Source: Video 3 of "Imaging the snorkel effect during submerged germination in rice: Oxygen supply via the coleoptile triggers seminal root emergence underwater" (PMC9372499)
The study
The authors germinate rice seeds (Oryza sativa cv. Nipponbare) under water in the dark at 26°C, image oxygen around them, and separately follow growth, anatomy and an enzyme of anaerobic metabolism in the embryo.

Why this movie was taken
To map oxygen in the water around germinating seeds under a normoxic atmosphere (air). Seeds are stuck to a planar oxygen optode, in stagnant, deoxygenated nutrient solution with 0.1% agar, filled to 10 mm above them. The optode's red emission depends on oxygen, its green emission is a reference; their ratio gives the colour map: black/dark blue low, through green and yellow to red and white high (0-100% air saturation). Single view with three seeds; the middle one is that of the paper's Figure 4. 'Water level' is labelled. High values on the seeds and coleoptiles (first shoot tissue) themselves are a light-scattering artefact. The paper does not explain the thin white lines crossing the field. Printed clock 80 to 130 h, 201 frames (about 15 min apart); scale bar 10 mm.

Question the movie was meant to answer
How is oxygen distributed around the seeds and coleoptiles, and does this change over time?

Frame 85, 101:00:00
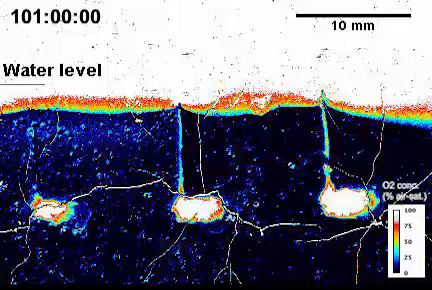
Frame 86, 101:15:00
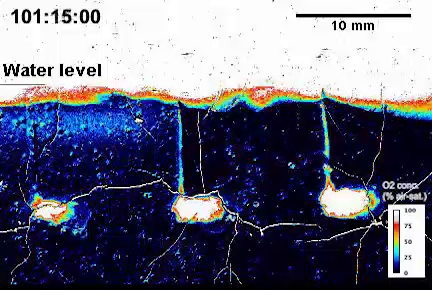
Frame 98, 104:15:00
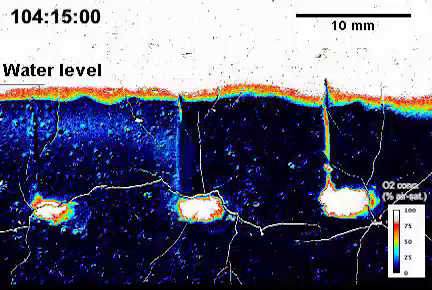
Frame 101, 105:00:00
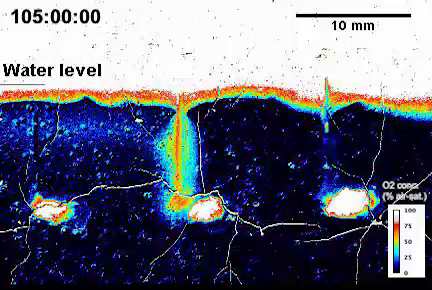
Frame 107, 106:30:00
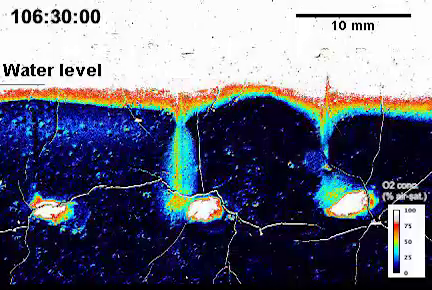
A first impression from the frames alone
Tip height does not predict when air delivery starts: one tip waits about 2 h above the mark, two open at or just below it. Frames: the right tip reaches the water mark near 102:45, stands about 0.5 mm above it and still reads near zero until 104:45. The middle and left shoots release oxygen with tips apparently still slightly below the mark. In all three, the tip's low signal clears as, or just before, oxygen appears below. Inference: a separate opening step gates the snorkel, such as rupture of a water film or meniscus, dewetting of the cuticle, opening of a tip pore or slit, or drainage of liquid from the cavity. This would be a wetting or anatomical switch rather than a growth threshold.

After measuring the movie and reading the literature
One rice shoot tip waited above water mark
In one of three underwater rice seedlings the shoot tip stayed at or above the marked water level for over two hours, still reading almost no oxygen, before oxygen appeared along the shoot; the other two opened just below the mark, which is not the true water line at the middle seed.

What cannot be tested comes first: there is no side view, no image of a water film and no tip section, so the proposed opening mechanism is untested. The claim that a tip waits above the water rests on 1 of 3 seeds.

A submerged rice seedling pushes up a hollow sheath, the coleoptile, that works as a snorkel. Does air enter at a given tip height, or when something opens?

The reader's heights are confirmed. The right tip reached the drawn mark at 102:45, grew to 0.4-0.6 mm above it and read 0-2% until 104:45, clearing at 105:00 as the shaft signal changed. The middle seed released oxygen at 104:15-104:45 with its tip 0.8-0.9 mm below the mark, the left at 112:30 about 0.3 mm below.

The interpretation is only partly supported. The mark is not the local water surface. The paper's red images show a faint water edge sagging at the middle shoot, about 1 mm below the dashed level. The middle tip therefore opened roughly at its own water line, and the left at its local edge. These two openings are ordinary. The right tip remains: it stood about 1-1.6 mm above the neighbouring white/red edges and still read near zero. A wedge along that shoot and a later cone suggest water drawn up it. A clinging film that breaks is my preferred cause; a tip pore or slit is not excluded.

Three measurements go against a clean switch. The right seed's halo built over 0.5-2 h, so sudden filling is weakest in the seed that waited. In the middle seed oxygen appeared one frame before the tip cleared, so clearing may be a consequence. And the white/red edge is only a proxy for water. In favour, shaft signals changed within 1-3 frames in 3 of 3 seeds, and halos rose that fast in 2 of 3, with no large surface shift at release.

The paper already reports a variable lag, 3.2 +/- 2.0 h in seven seeds, without a cause. Its surface time for the middle seed, 101 h, matches contact with the oxic layer, 1.4-1.7 mm below the mark, so part of that lag may be growth. I found no report of a tip-opening step in the openly searchable literature. The other movies have no oxygen data.

A side view of tips with simultaneous oxygen imaging, with and without surfactant, would decide.

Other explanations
1. Ordinary height threshold plus local level error: explains 2 of 3 seeds; needs the right seed's water to reach its tip, e.g. by a climbing meniscus, and then differs little from the film reading. 0.3.
2. Anatomical opening (tip pore, slit, cell death): not excluded. The source cites Kawai and Uchimiya for cell death about 6 h after O2 exposure and full opening by 24 h; the right tip had about 6 h in oxic water, the other two 3-4 h. No tip image in Figure 5. 0.12.
3. Drainage of a liquid-filled cavity: sections show a hollow coleoptile under water but not whether it held gas or liquid in life. 0.05.
4. Optode reading only: the low tip signal may just be anoxic wet tissue pressed on the sensor, clearing as a consequence of gas entry; supported by the middle seed's order of events. Shielding with air already inside is disfavoured because the tip reads high within minutes with the tissue still there. 0.05 as the full account.
5. Common disturbance: right and middle released 45 min apart, 3-3.75 h after the frame-86 shift; nothing comparable at release and the left opened 7.5 h later. 0.03.

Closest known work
Nearest, opened: PMC9372499, the source. Same movie, variable lag and burst published. Left as new: one seed's tip reading near zero at 0.4-0.6 mm above the mark and clearing in the frame of release; and that the middle seed's lag starts below the drawn surface.
PMC7465159 (opened, keyword passages): review; hollow coleoptile lets O2 flow once it reaches the surface; no delay or gate in the passages seen.
PMC4495287 (opened, keyword passages): planar optodes on older rice, emerged versus submerged; root oxygen loss, no coleoptile emergence event in the passages seen.
PMC9597502 (opened, keyword passages): coleoptile senescence and splitting over days; slower than these steps.
PMC4071835 (not opened): leaf gas films on submerged rice; leaves, not coleoptile tips.
PMC9293169 (not opened): gas movement through rice aerenchyma from emerged leaves.
Kawai and Uchimiya 2000 known only through citations.

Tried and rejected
The drawn mark as a threshold: rejected, the local water edge in Figure 4 is curved. The white/red boundary as the surface: a proxy only, since it moves with oxygen and jumped at frame 86; left values in a check are contaminated by the label and replaced by the crop in a check. Automatic tip finder failed for the left seed until label rows were excluded. Box 'R_embryo' missed the right embryo halo and was replaced. An abrupt halo in all three seeds: rejected, the right one is gradual. A shared disturbance at release: looked for, not found. Growth movies cannot test the claim; the first shows a tip crossing its level between 2-h frames.

